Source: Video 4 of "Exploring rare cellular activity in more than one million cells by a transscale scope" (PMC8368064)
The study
The authors build AMATERAS1.0, a wide-field fluorescence imaging system with a field of view of 14.6 × 10.1 mm and a resolution of about 2.3 µm, and test it on several samples, including living cells.

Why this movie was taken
It is the live Dictyostelium discoideum test. Ax2 cells from a clonal line express Red-FL2, a fusion of Flamindo2 (green, dimmer when cAMP rises; also pH-sensitive) and mRFP (red, insensitive to cAMP). In the overlay, low-cAMP cells look yellow and high-cAMP cells look red. Cells were starved in buffer at 0 h in a glass-bottom dish at 22 °C and imaged every 30 s from 4 to 20 h; the file holds about 481 distinct frames, so steps may be nearer 2 min. Top left: full field, clock in hh:mm since starvation, scale bar 5 mm. Panels i (top right), ii (bottom right) and iii (bottom left): magnified views of the boxed areas, labelled scale bar 200 µm.

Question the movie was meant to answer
How do cAMP signal and cell positions change over time after starvation, across the whole field and at the level of single cells?

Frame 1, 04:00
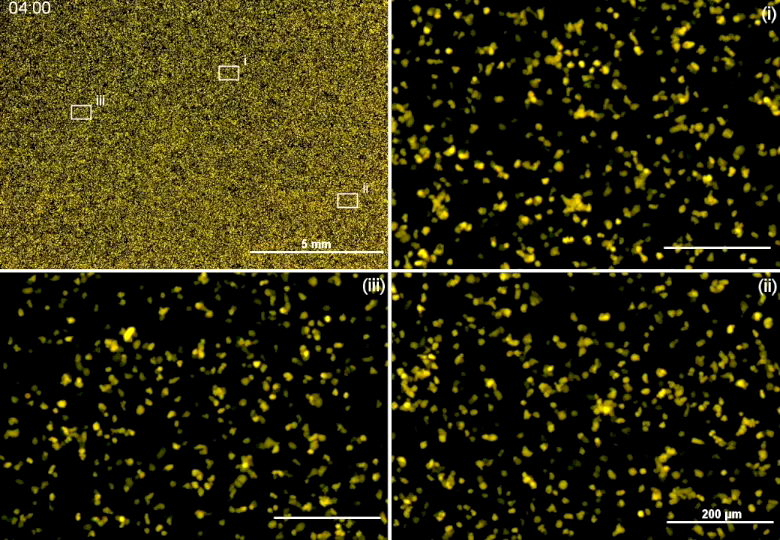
Starved Dictyostelium amoebae are spread here as a nearly even lawn of single cells, before any visible collective order. From other work, starvation makes them express the cAMP receptor cAR1, the adenylyl cyclase ACA and a secreted phosphodiesterase. A cell whose receptors bind cAMP makes more and secretes part of it, exciting its neighbours. It then adapts while phosphodiesterase clears the signal, so cAMP can travel as repeating waves, typically every several minutes. Cells crawl toward each wave's source, then adhere into streams and mounds.

Red-FL2 reports cytosolic cAMP: Flamindo2 dims as it rises, while mRFP stays as the reference, although acidification could also dim Flamindo2. The experiment asks where signalling begins, how far it spreads, and how it relates to each cell's movement.

At 4 h, most cells keep strong Flamindo2 relative to mRFP, so cAMP appears low, and no wavefront crosses the lawn. The slight ratio drift across the full field could be uneven illumination. In all three magnified areas, cells are compact or mildly elongated, alone or in small clusters with no shared orientation. Uneven brightness between cells probably reflects reporter level or cell thickness. One frame cannot exclude weak or unsynchronised pulses.

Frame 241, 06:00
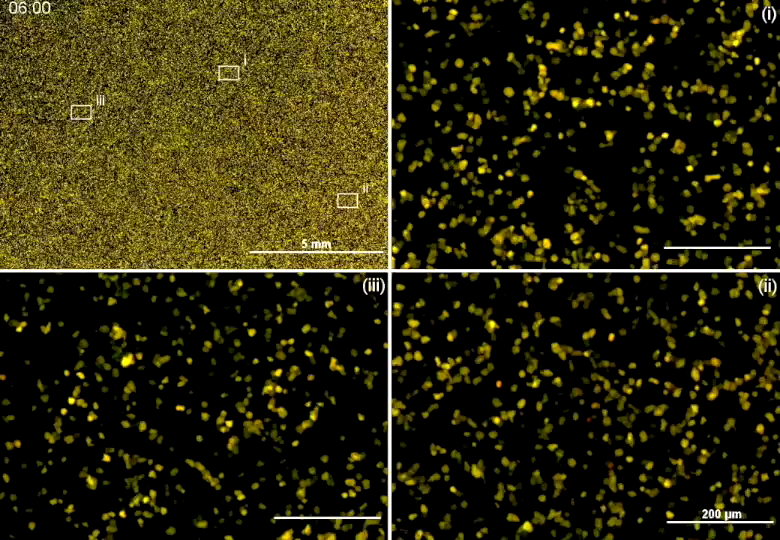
The amoebae are still in the pre-aggregation phase: they crawl and exchange neighbours, but no territory or stream has formed. Several small clusters present at 4 h in areas i and ii loosen while others form and dissolve, so these early contacts look transient, probably chance encounters of motile cells rather than the stable adhesion of later streams. By 6 h area i has patchy cell-free gaps, which could be random crowding or a first bias in movement; their persistence will tell.

Sporadic cAMP rises begin only at the end of this interval. Almost no cell has low Flamindo2 relative to mRFP until about 5:45; by 6 h one to four cells do in areas ii and iii, out of well over a hundred in each. Most of their neighbours do not share the change, so relay is at best very local; a companion analysis of the same field links a few pulses into small clusters by this time. Reporter variation or acidification in unhealthy cells could explain single cases. Probably cAR1 and ACA are still building up toward the level needed for relay. No pulse sweeps any of the three areas up to 6 h.

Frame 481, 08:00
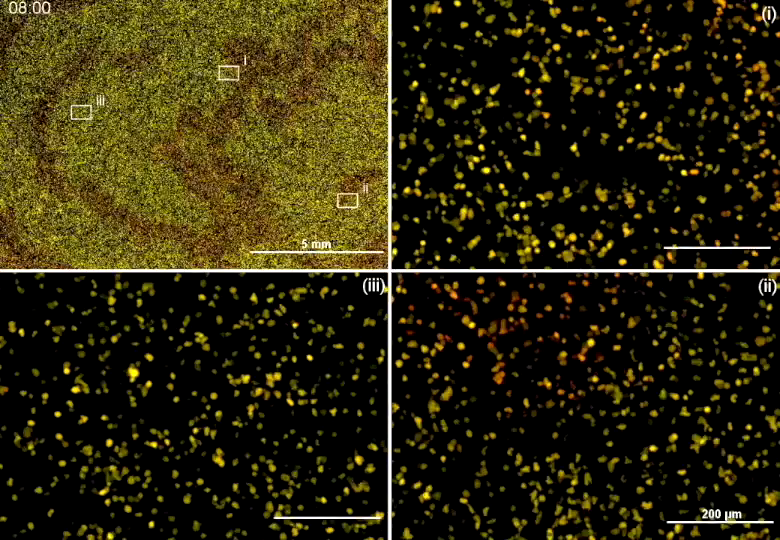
The amoebae have switched on cAMP relay, and their signalling has become rhythmic. Small groups of neighbours share falls in Flamindo2 relative to mRFP from about 6:15 to 6:45, and by 7 h such rises in cAMP recur about every 10 minutes in areas i and iii, with recovery between them. By 8 h high-cAMP fronts about half a millimetre wide and several millimetres long cross the field, including an arc around area iii and a more irregular front near area i.

Successive fronts cross area i from left to right at roughly 300 µm/min, so their source lies to its left. In area ii, from about 7:30, the rise instead circles a point inside the area about once every nine minutes, the core of a spiral wave; at 8 h the front's edge divides responding cells from low-cAMP neighbours a few cell lengths away.

The repeated recovery and shared response favour cAMP waves over unhealthy cells. Probably cAR1 and ACA have reached the level needed for relay, while adaptation and phosphodiesterase reset cells behind each front.

Positions lag behind signalling: cells remain dispersed, with fewer clumps and no streams. Area i's gap partly persists but shifts, without cells gathering around a centre.

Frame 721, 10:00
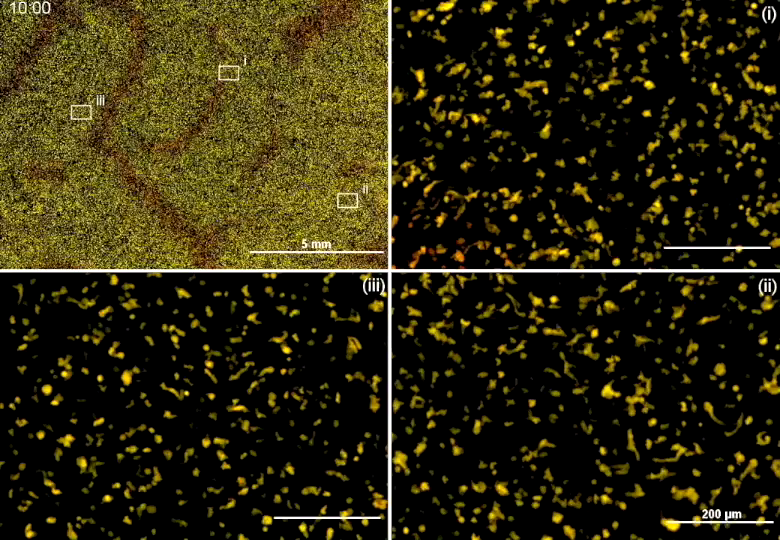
The amoebae now sustain rotating spiral cAMP waves and are beginning to polarise. Curved fronts with free ends turn about once every nine minutes until 9:30, around more than a dozen rotation centres that hardly move in that time. In other work, spirals fire more often than circular sources and take over the field (PMC10027319). The fronts stay about half a millimetre wide and travel at roughly 350 µm/min, each cell's rise lasting about two minutes, so relay itself is steady. By 10 h the interval has stretched to about 12 to 14 minutes, leaving wider low-cAMP ground between fronts.

Area ii holds a core whose wave turns counterclockwise, so its cells respond from different sides in turn; the core leaves past the upper left after about 9:15, and fronts then cross the area from the left. Area i is swept from the left about every nine minutes, and by 9 h its cells drift slightly leftward, against the waves, as chemotaxis predicts.

Cell shape changes later: from about 9:20 cells lengthen, and by 10 h many in all three areas are elongated or branched, probably promoted by repeated pulses. A few long shapes in area ii may be cells touching end to end, but no streams or mounds have formed.

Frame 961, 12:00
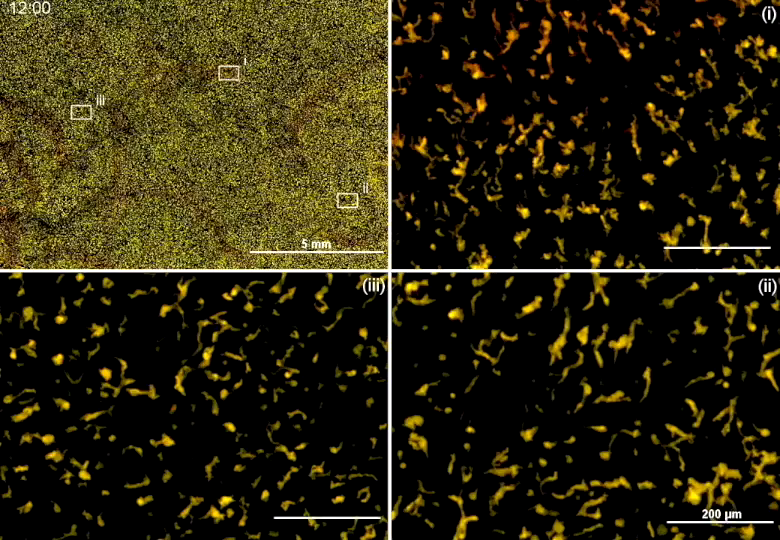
The amoebae signal more slowly now, yet each pulse shapes them more strongly. Area ii rises about every 15 minutes (10:24, 10:40, 10:54, 11:10, 11:26, 11:40, 11:56), areas i and iii every 11 to 20 minutes, and area iii shows no clear pulse between 11:00 and 11:40. Most earlier rotation centres are gone, and bands across the field are fainter and more fragmented. Bleaching may contribute to the fading, but the longer interval is real; perhaps the spirals meet and cancel, or cells change their excitability.

Wave sources also move. Fronts now enter area i mainly from above, and area ii from its upper right after 11 h. The cells drift toward those sides, against the waves. By about 11:40 faster waves, about 10 minutes apart, start to enter area iii from its left.

Elongation follows single pulses: cells in area i are compact before the 10:44 and 10:56 rises and long by 11:00, so actin-driven polarity is probably renewed by each wave, with some persistence between them.

By 12 h many cells in area ii share an oblique axis and some form short end-to-end chains, beside clumps and wider cell-free gaps. This fits shared guidance and early adhesion, but the chains could be brief contacts. The full field shows slight density mottling, without continuous streams or mounds.

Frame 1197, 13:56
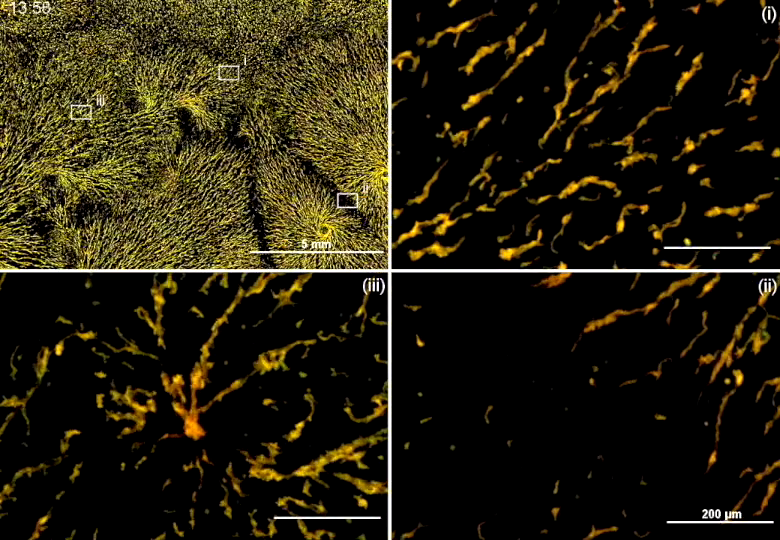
The amoebae have gone from short chains to territory-wide streaming, mostly within about an hour, as cAMP waves quicken again to about every 10 minutes. In other work, aggregation likewise starts when wave frequency rises (PMC10027319). Radial order appears first on the left by 12:40 to 13:00, then in the centre and on the right, and by 13:56 streams millimetres across converge on several centres. Waves turn around the lower right centre, where cells gather in a ring with a hole, a spiral core made visible. From other work, cells in streams adhere head to tail and relay cAMP to followers.

Area i shows how guidance depends on pulses: no wave passes from 12:00 to 12:42 and its cells round up; then repeated fronts from the lower left lengthen and align them by 13:18, and they drift down that axis, against the waves.

Area ii lies on a border between territories and empties, its cells leaving toward the upper right and the lower left, and a few single cells remain.

Area iii is reorganised: parallel streams at 13:18 break up by 13:36 and converge on a new local focus. Its core has high cAMP at 13:36, 13:48 and 13:58, each time before the surrounding streams by about two minutes, so it is acting as a signalling source.

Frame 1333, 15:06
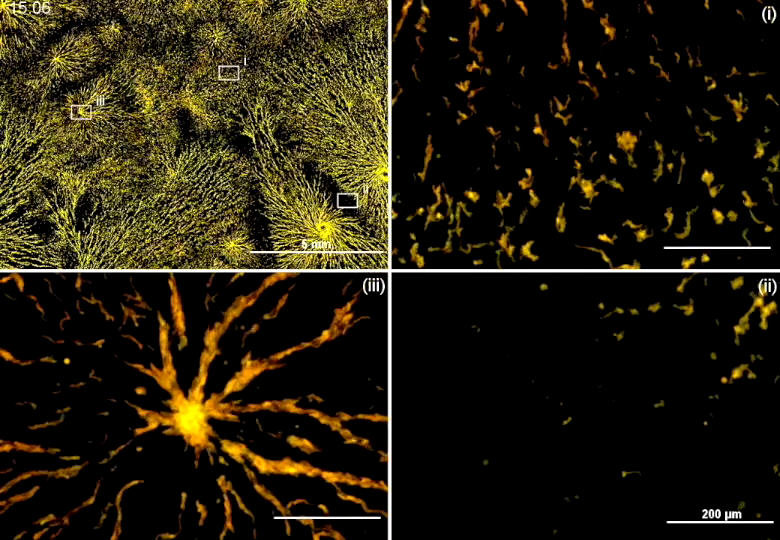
The amoebae are redrawing their territories: new local centres capture cells from the large streams while area iii's focus grows into a mound. That focus pulses every 8 to 10 minutes and leads its surroundings: its core has high cAMP at 14:54 and the streams at 14:56, then the core at 15:04 and the streams at 15:06. The delay grows with distance from the core, as expected for an outward wave relayed against inward cell movement, and the core's quick recovery argues against thickness or lasting acidification.

Area i's streams come apart when their signal stops. No shared rise crosses it between 13:56 and about 14:36; during that pause the streams fragment, their cells shorten, and the common axis is gone by 14:44. Area iii keeps pulsing meanwhile, so the loss is local, and repeated waves are probably needed to hold a stream together. Rises resume at 14:38, soon arriving from above, and cells lengthen again. By 15:06 its upper cells are elongated with high cAMP toward a new centre just outside.

Other centres form at upper left and lower middle, perhaps where local pulses outcompete or replace distant ones. Older centres on the right persist. Area ii empties further as stream tails withdraw, and its remaining cells show no clear pulse after about 14:28.

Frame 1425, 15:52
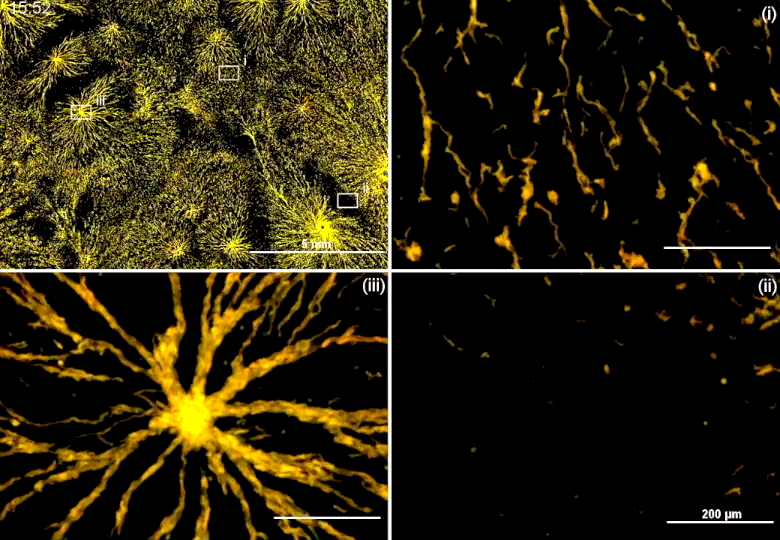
The amoebae are splitting the large territories into smaller ones, with local centres now recruiting their surroundings. In the lower left, long streams break into dispersed cells while new radial centres form nearby and along the lower edge, probably because local pulses reach those cells before distant waves.

Area i shows recruitment stepwise. Waves from the new centre above cross it about every 10 minutes: at 15:28 cells nearer that centre have high cAMP while those farther away are low and compact, and by 15:36 cells are elongated along the centre's axis. The cells drift toward it, against the waves, so each outward wave renews polarity and direction. By 15:52 short chains have joined into thin streams, probably through head-to-tail adhesion.

Area iii's mound pulses on every 8 to 10 minutes, its core leading the streams by about two minutes (15:20 then 15:22, 15:28 then 15:30, 15:38 then 15:40). Nearly the whole territory answers each pulse, and its streams lengthen, thicken and fill the sparse side.

In area ii the remaining clump thins. After about an hour without a clear pulse, the clump and nearby stragglers rise together at 15:42 and 15:52, so these cells can still respond, probably to waves reaching them from outside.

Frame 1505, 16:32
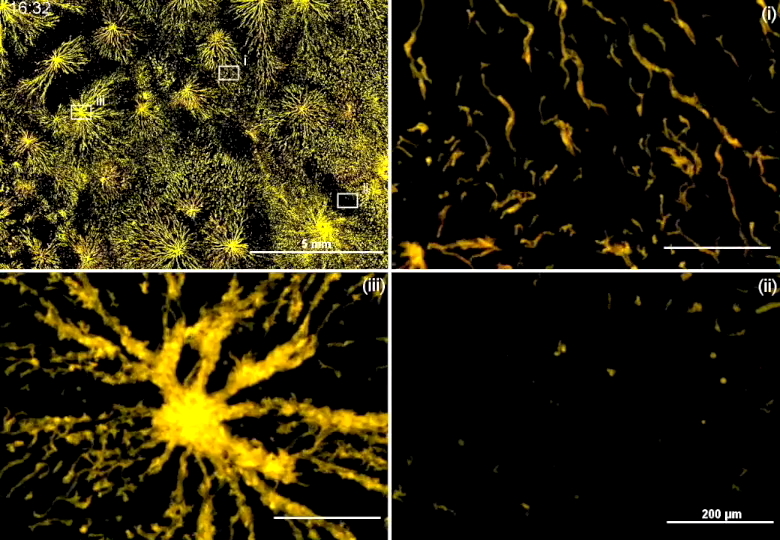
The amoebae of area iii lose their common pacemaker, and the mound's streams start to come apart while its core is still growing. Until 15:58 the core leads an almost synchronous rise through all streams every 8 to 10 minutes. The next rise is broken: it starts at the lower right base at 16:08, fills the right-hand streams by 16:12 and reaches the upper left ones only at 16:16 to 16:18. The wave may have become rotating around the mound, or two sources may have fired. No shared rise follows around the mound through 16:32.

From 16:12 the lower left streams loosen into separate cells, while upper ones thicken and partly merge. Loss of repeated guidance would explain this; in other work, secreted counting factor also triggers stream break-up (PMC6592521).

In area i, waves still come from above every 10 minutes and the upper streams persist, but lower cells lose the common axis by 16:26, and some gather at a clump at the lower corner, possibly a rival centre. The long stream feeding the lower right centre also fragments, while smaller radial centres sharpen elsewhere. Area ii is nearly empty, though its few stragglers still rise at 16:00, 16:12 and 16:24.

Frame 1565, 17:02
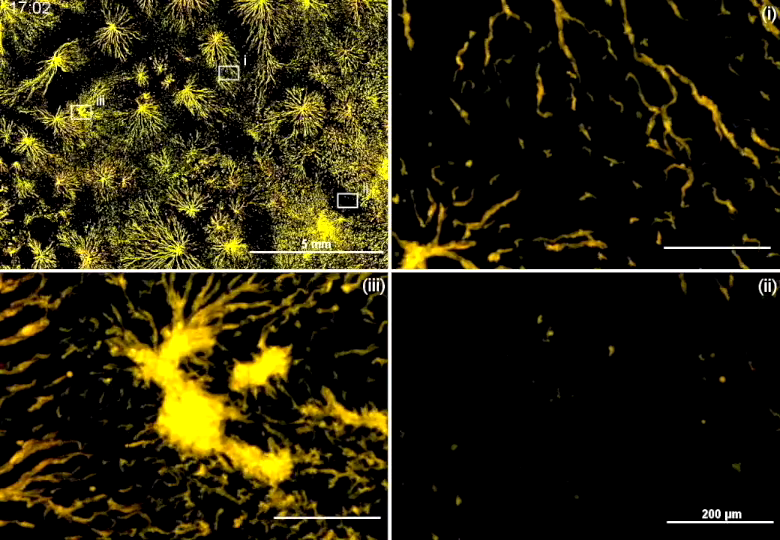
The amoebae around area iii are switching allegiance, so the mound is now losing its catchment and fragmenting. Left-hand cells have high cAMP every eight minutes (16:36, 16:44, 16:52, 17:00) while the core no longer leads. By 16:48 they form parallel chains heading away, toward a centre just left of the area, which has kept a fast, regular rhythm while the mound's own stalled.

The right and lower streams come apart, and one thick upper right stream separates as an isolated clump. Cells above instead fan onto the remaining upper arm, which may be becoming a second focus. The outside wave still sweeps across the remains: left-hand cells and left arm have high cAMP at 16:52, the upper lobe and core margin at 16:54, the detached clump at 16:56, and the mound recovers by 17:02. That order fits relay passing from left to right and reaching the clump, probably through diffusing cAMP, though independent pulsing is possible.

In area i, the clump at the lower corner proves to be a rival centre: it pulses about every eight to ten minutes and grows radial streams while the ground between it and the upper streams thins. The lower right centre loses its long streams, and small centres multiply elsewhere.

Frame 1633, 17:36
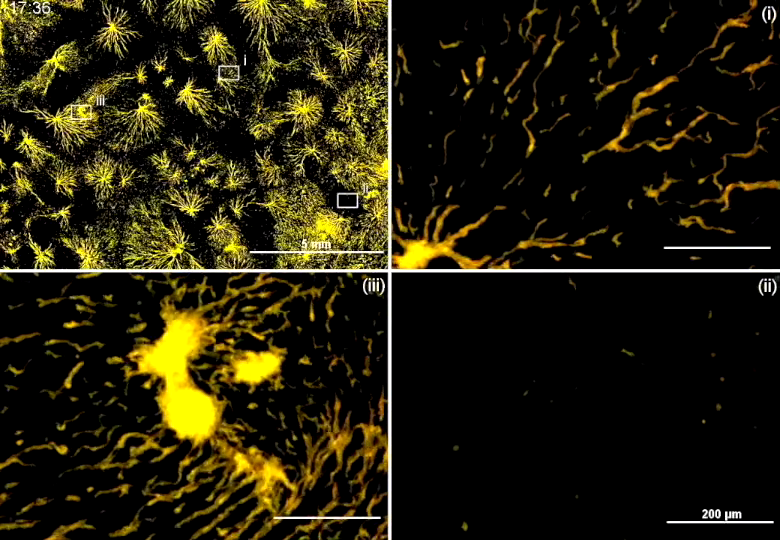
The amoebae in area i have changed allegiance: cells that fed the upper streams now line up with the rival centre at the lower corner. The old streams break up between 17:08 and 17:24, then the freed cells re-form chains along a nearly perpendicular axis, with branches merging toward that centre. Its core has high cAMP at 17:30 while outlying cells are low; the rise spreads through the nearer chains at 17:32 and reaches the outer ones by 17:34. Waves leave this corner about every eight minutes, faster than the ten minutes of the earlier centre above, and cells now drift toward it. In other work, faster sources displace slower ones (PMC10027319).

In area iii the mound compacts but keeps losing cells. Its lower lobe frays, the right stream dissolves, and the upper fan shrinks, although its lobe still has high cAMP at 17:06 and 17:28. More than one rhythm now reaches these cells: left-hand cells rise at 17:16, 17:22 and 17:30, while lower right cells rise at 17:20, 17:28 and 17:34, so no single front explains both. Many lower cells share an oblique axis and still drift leftward.

Across the field, dispersed cells thin as compact radial territories sharpen; area ii stays nearly empty.

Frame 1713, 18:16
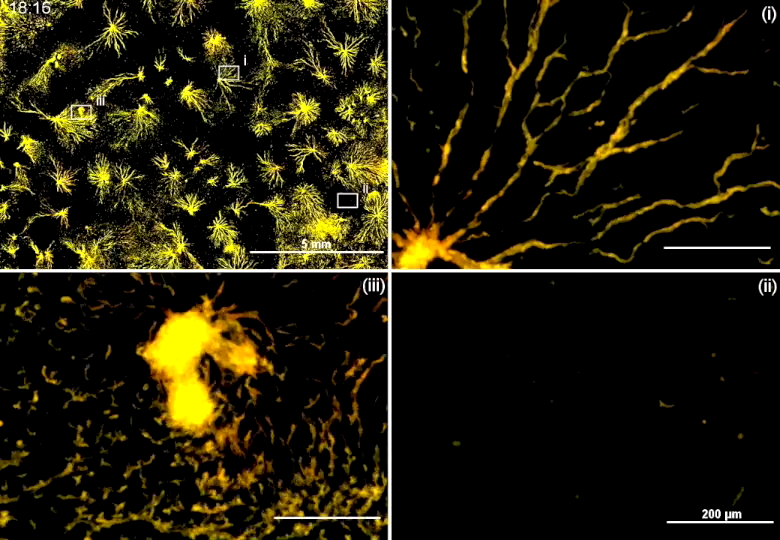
The amoebae in area i are consolidating around the lower corner centre. Separate chains join end to end into long branching streams, and few single cells remain between them, probably because head-to-tail adhesion now reinforces shared guidance. Rises come every seven to eight minutes, and the part near the centre leads the outer streams by about two minutes (17:48 then 17:50, 17:56 then 17:58, 18:10 then 18:12). So the centre sends waves outward, at roughly 150 to 200 µm/min, while cells move in.

In area iii the mound recaptures the detached clump. Cells bridge the gap from about 17:44, and by 18:16 the clump joins the upper lobe as a broad arm. Control of the surroundings shifts at the same time. Left-hand cells still lead at 17:40 and 17:50, but the upper lobe rises first at 18:06 and 18:14, and the arm and the cells to the right follow by about two minutes. Local pulses from this lobe probably drew the clump in. Meanwhile the lower lobe shrinks, the parallel chains below break into short cells without a common axis, and leftward drift ceases, so the left centre's hold there is failing.

Elsewhere, territories keep contracting and cell-free ground widens; area ii holds only stragglers.

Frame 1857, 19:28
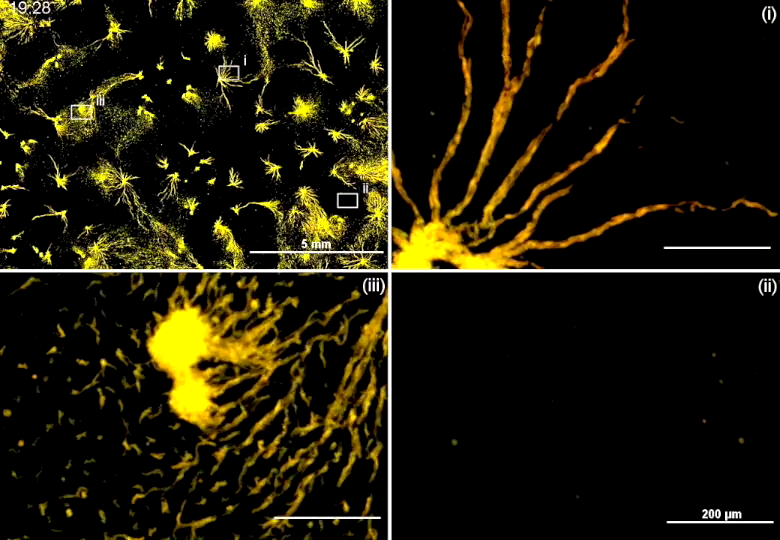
The amoebae are consolidating around area i's centre, while area iii's cells switch allegiance again. In area i, side branches are absorbed into about six nearly unbranched cables and outer tails draw inward, leaving little between them. The streams rise about every eight minutes at first (18:40, 18:48, 18:56, 19:04) and less regularly afterwards, so pulsing continues as they tighten.

In area iii waves now arrive from the upper right, where a large stream leads to another centre. By 18:40 the rise starts at that side and passes down and left within about two minutes, and it repeats every 8 to 12 minutes (18:50, 18:58, 19:10, 19:22). Right-hand cells form long parallel chains along that axis, and cells drift up it, against the waves. As the left side thins, the reattached arm shortens, then frays by 19:28 into a fan joined by chains at the lower lobe. The clump's recapture was therefore not lasting. The two bright lobes shrink, and with both waves and drift pointing the same way, the fan is probably shedding cells toward that centre.

Many small territories contract into clumps, but others loosen or gain long streams. Area ii keeps a few rounded, nearly immobile stragglers with no clear rhythm, probably nonresponsive or unhealthy.

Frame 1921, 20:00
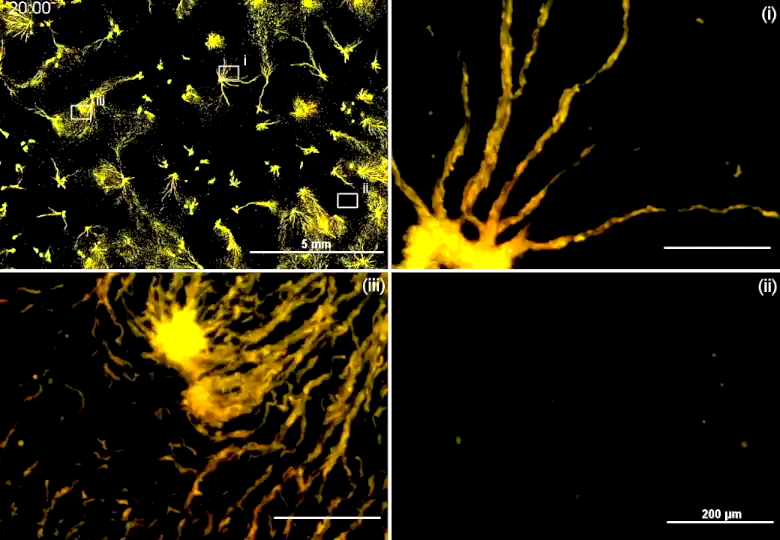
The amoebae in area iii are dismantling the lower lobe, and much of it now spreads into a loose fan. The lobe stays compact until 19:38, frays from 19:44, and by 20:00 forms a loop around a thinner middle. Waves keep coming from the upper right about every nine minutes: the chains there rise at 19:40, 19:48 and 19:58, and the lower lobe and chains below follow by about two minutes. Cells drift back along that path, and chains sweep from both lobes toward the upper right centre, supporting net shedding. Outside waves probably redirect mound cells before adhesion locks them in.

In area i, the centre still leads. Inner stream ends begin to rise at 19:34, 19:42 and 19:52, and the rise fills the outer parts within about two to four minutes, so outward relay continues about every nine minutes as the cables shorten. Meanwhile tails withdraw, one short stream is absorbed, and the core enlarges.

Area ii stays nearly empty, with its few stragglers in place. At 20 h many clumps have condensed elsewhere, but other territories remain fluid, so signalling still outpaces stable gathering.

